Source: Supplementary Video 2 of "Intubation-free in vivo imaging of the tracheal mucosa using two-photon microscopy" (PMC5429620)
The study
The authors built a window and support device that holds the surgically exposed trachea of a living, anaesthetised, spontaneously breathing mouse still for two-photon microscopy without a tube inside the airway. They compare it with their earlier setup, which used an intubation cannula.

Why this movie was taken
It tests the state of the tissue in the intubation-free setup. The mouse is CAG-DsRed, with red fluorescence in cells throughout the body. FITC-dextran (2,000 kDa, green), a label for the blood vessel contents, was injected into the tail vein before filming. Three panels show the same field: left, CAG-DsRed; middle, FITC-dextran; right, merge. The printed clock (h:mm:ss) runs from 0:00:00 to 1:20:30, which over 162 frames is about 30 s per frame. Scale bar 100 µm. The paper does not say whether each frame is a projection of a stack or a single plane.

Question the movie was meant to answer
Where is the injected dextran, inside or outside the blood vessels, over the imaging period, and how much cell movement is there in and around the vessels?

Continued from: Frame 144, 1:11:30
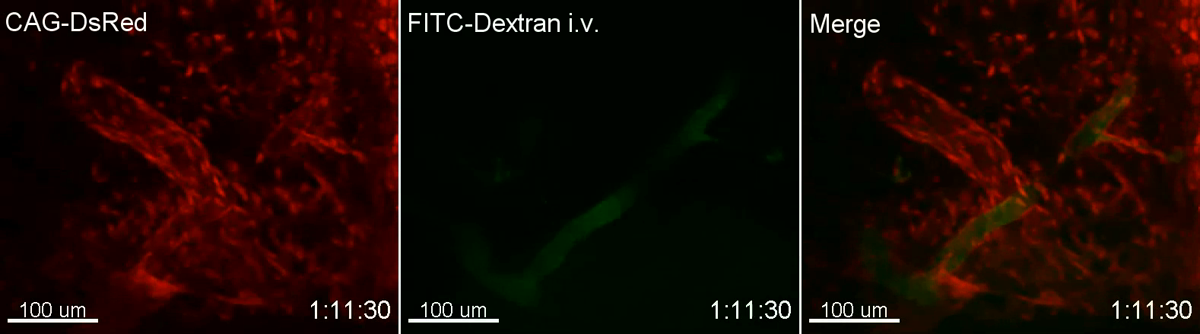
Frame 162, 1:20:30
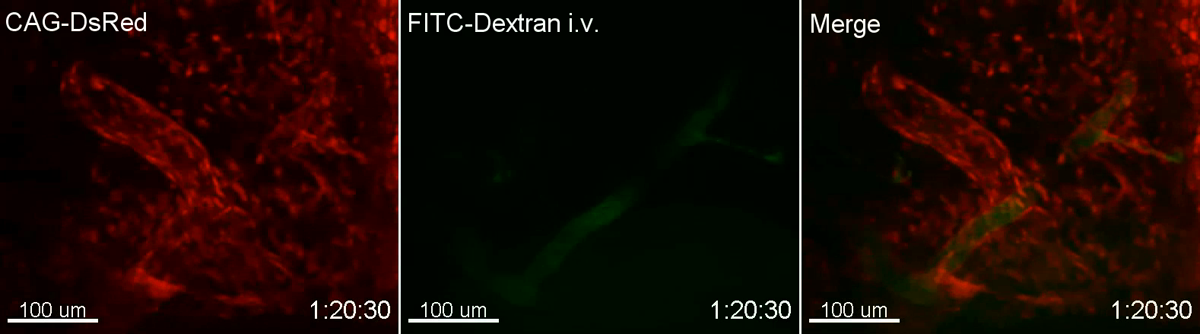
The plug in the side branch clears as the crawling cell reaches the main vessel. At 1:12:00 the DsRed body sits at the branch's base and dextran already reappears behind it; by 1:13:00 the line is back, and by 1:14:30 it runs clearly to the tip. Restored plasma flow past one leukocyte explains this order better than a tilt, since the DsRed outline of the branch changes little. Dextran then flickers in strength but remains to the end, with no halo.

In the stroma below the main vessel the diffuse signal is now strongest, about a fifth of the displayed signal left in the vessel. The rest of the stroma and the dextran-free tube stay dark. The barrier therefore still holds most of the tracer at 80 minutes, but a small local leak is likely; background change in this weak signal cannot be fully excluded, and smaller plasma proteins could escape more easily.

Most DsRed cells, including the spot by the dim stretch, hold position. The body beside the tube rounds up, then separates at about 1:17:30 into two bodies that stay apart, perhaps two touching cells parting. A third small body appears beside them briefly. No cells gather along the vessels.

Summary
In the tracheal mucosa, endothelium keeps large plasma molecules in the blood, while resident cells populate the stroma and a few leukocyte-like cells patrol. At 0:00:00 dextran fills a main vessel, its side branch and a capillary loop; a wide tube walled by DsRed cells holds none. By 0:20:30 a second vessel and an apparent junction have appeared, and capillaries follow from about 0:24:30 to 0:31:00. They keep vessel shapes while DsRed structures change across the field, so tissue shifting in depth is the likeliest cause. From 0:31 to 0:40 the view moves back toward its starting depth.

Dextran in the main vessel falls from about 0:10, to roughly half by 0:40 and a fifth by the end, probably through clearance, with bleaching possible. From about 0:35 a faint diffuse signal grows in the stroma below the main vessel. A DsRed cell crawls through the side branch from 1:00:30 to 1:06; another passage, back toward the main vessel, empties the branch of dextran by 1:11:30, and it refills from 1:12:00.

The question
Most of the tracer stays inside the vessels: columns have smooth borders, the upper stroma returns to background, and the dextran-free tube never fills. It does not all stay inside, as far as this movie can tell. The haze below the main vessel covers about 20,000 µm² by the end, at about a fifth of the vessel's remaining displayed signal but only a few percent of its starting signal. Slow local leakage is the likeliest reading, with rising background the alternative. In the study's intubated mouse, given a smaller dextran, haze fills nearly the whole field within an hour, so the escape here is slight by comparison.

Cell movement is limited but real. Most DsRed cells hold position. A minority crawl at about 9–13 µm per minute: one leaves the main vessel's flank and turns back (0:03:30–0:17:30), one moves inside the main vessel (0:23:00–0:25:30), and others cross the stroma (0:39:30–0:45:00 and 0:55:30–1:00:00). None accumulate at vessel walls. Depth shifts hide some movement before 0:40, fast blood cells are missed, and DsRed does not identify cell types.

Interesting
The side branch is probably patrolled by a leukocyte (fairly sure). A DsRed body fills a moving dextran gap, travels base to tip at about 13 µm per minute, and a similar body returns faster while plasma vanishes behind it. This matches monocyte patrolling speeds in microvessels (PMC5742122), although a neutrophil or T cell is possible. A CX3CR1 or Ly6G reporter with faster imaging would identify it and show whether one cell made both trips.

The late haze may mean a small local leak even without intubation (moderately sure). Repeating the imaging without dextran, in stacks, would separate tracer from background.

The dextran-free tube is probably a lymphatic (moderately sure). It stays empty while neighbouring vessels fill, and its upper end looks rounded, as a blind-ended initial lymphatic would, though it may simply leave focus. A Prox1 reporter or LYVE-1 staining would test this.

